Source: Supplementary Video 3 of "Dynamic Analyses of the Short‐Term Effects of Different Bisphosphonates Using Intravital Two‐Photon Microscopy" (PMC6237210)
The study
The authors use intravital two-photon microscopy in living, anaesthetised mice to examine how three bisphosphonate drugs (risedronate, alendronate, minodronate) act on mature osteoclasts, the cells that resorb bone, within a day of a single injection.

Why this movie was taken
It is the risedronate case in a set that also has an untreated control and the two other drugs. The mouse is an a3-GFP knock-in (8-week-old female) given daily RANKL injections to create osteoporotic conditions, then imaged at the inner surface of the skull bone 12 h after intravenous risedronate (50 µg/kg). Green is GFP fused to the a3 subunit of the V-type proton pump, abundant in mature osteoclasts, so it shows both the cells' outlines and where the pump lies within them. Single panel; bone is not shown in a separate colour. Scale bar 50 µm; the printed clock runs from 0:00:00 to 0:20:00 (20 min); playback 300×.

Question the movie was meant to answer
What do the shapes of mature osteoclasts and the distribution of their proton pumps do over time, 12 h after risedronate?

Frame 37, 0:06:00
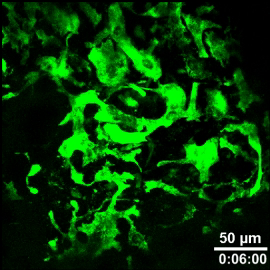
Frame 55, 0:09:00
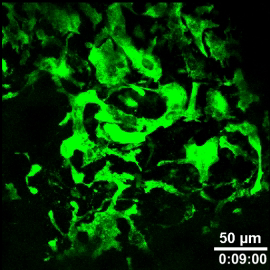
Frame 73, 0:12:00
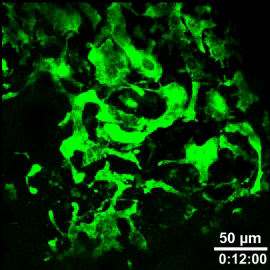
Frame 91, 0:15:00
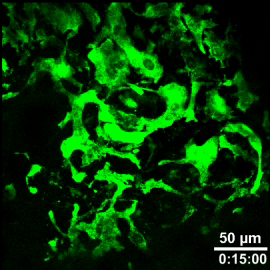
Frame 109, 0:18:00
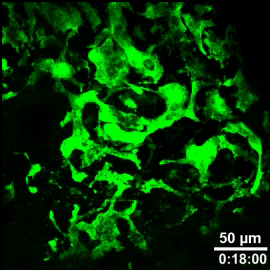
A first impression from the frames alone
One osteoclast complex separates into a compact pump-rich lobe and a pump-poor lacy lobe. At the start this region is broadly mottled with a ragged outer edge. By the middle of the movie the outer part is a compact, saturated, smooth-edged body. The inner part has become a lattice of thin a3-positive septa around dark, nucleus-sized compartments. The notes record the 2 µm edge retraction but not this partition. Established: vesicles carrying a3 can be redistributed in osteoclasts. Inference: this may be a slow regional sorting of pump vesicles that the search for accumulation at one edge would miss. It could also be vacuolation in one lobe, nuclei coming into the imaged plane, or two cells drawing apart.

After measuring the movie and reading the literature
Bright and lacy osteoclast lobes: no sorting seen
In one bone-eating cell complex, a bright lobe and a paler, lacy lobe were already side by side when filming began, and over 20 minutes their measured brightness drew closer, so this movie gives no evidence that the proton pump sorts into one lobe.

The tests that would settle pump sorting, unsaturated signal through a z-stack and nuclear or membrane labels, cannot be run on this movie. Over half of the outer lobe is clipped. What follows concerns one complex in one mouse.

In this movie, 12 h after risedronate, a complex of a3-GFP osteoclasts has a bright outer lobe beside a dark space and a paler, mesh-like inner lobe. The first reader saw a mottled region become divided into a compact pump-rich body and a pump-poor lattice, and suggested slow sorting of pump vesicles.

The lobes are real, and the outer margin does change: its ragged projections withdraw and the edge is smooth from about minute 8, with the lobe's area shrinking about 10%. The partition does not develop. At minute 0 the medians are already 251 and 136 of 255. The inner lobe then grows brighter and larger, its summed signal rising 31%. The inner-to-outer brightness ratio ended higher in 32 of 32 choices of region and threshold, although these overlap and two showed almost no change. The count of saturated outer pixels is flat, so the rise in saturated fraction reflects shrinkage. Sorting into the outer lobe predicts the reverse.

Whether the mesh sharpens is undecided. Some mesh is visible in the first image. Texture falls across the whole inner lobe but rises in its core, and counts of enclosed dark pixels rise or fall with the threshold. New vacuoles, or nuclei coming into view, therefore remain possible. Lateral drift and bleaching are too small to matter; movement in depth is untested.

Bright bodies beside paler, mesh-like or spiky cytoplasm appear in 3 of 3 other a3-GFP movies. Among adjoining bright and dim boxes, contrast grew in only 3 of 20 here and 0 of 6 in the untreated movie, while it narrowed in 10 of 20 and 5 of 6. These are fixed boxes, not cells, and cannot test a drug effect.

The best explanation is ordinary shape change in a complex whose lobes differ in brightness throughout. The reason for that difference, thickness, depth or pump density, is untested, as is one cell versus two; no gap opens.

The source paper reports more shape change and altered pump localization but plots only deformation, and its figure series follows another region. Motile osteoclasts with this reporter (PMC6443987), a3-dependent lysosome movement (PMC5928161) and osteoclast networks with fission (PMC7938889) are already known. Nothing new is established.

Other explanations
1) Regional sorting of a3 vesicles into the outer lobe: predicts a falling lacy signal and growing contrast. Against: lacy sum +31%, ratio up in 32 of 32 choices, saturated pixel count flat. For: a hidden gain in the clipped lobe cannot be excluded. About 0.04.
2) Vacuolation, or nuclei coming into view, in the inner lobe: For: core texture and several dark-pixel counts rise; a small pale spot appears near x82, y144 from about frame 106. Against: whole-lobe texture falls, counts depend on threshold, mesh already present at minute 0. Needs nuclear and acid-compartment dyes. About 0.12.
3) Local depth or tilt change: could brighten or sharpen the pale lobe with no pump movement. Lateral drift is at most 0.1 px, but z is untestable. It may contribute to the best explanation and is counted within it.
4) Two cells drawing apart, or early fission: no gap opens by the last frame. About 0.03. Two touching cells from the start remains possible.
5) Display clipping alone creating the impression: about 0.06; the edge smoothing and lacy brightening are measured.

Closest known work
PMC6237210 (opened; source and nearest): same movie, general claim of more motility and altered pump localization; no lobe-level analysis. PMC6443987 (opened, passages): same group and reporter; resorbing, adherent versus non-resorbing, laterally moving osteoclasts; no two-lobe sorting in the passages read. PMC5928161 (opened, passages): a3 needed for lysosomes to reach the osteoclast periphery, over days in culture; differs in timescale and geometry. PMC7938889 (opened, passages): osteoclasts form interconnected networks and fission under RANKL in vivo; no fission seen here. PMC5775424 and PMC9120031: seen in search only. What is left as new: nothing established.

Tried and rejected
Lobe intensity and area over time, then repeated with 2 outer x 4 inner ROIs x 4 thresholds: contrast does not grow. Texture index: adding three dark compartments in simulation raised it by 0.07-0.08, but the real trend depends on ROI, so my first conclusion that the mesh does not form was too strong and is withdrawn. Enclosed dark pixels: threshold-dependent. First edge fit failed in some rows; restricted version used. Window and box-pair scans of all four a3-GFP movies.

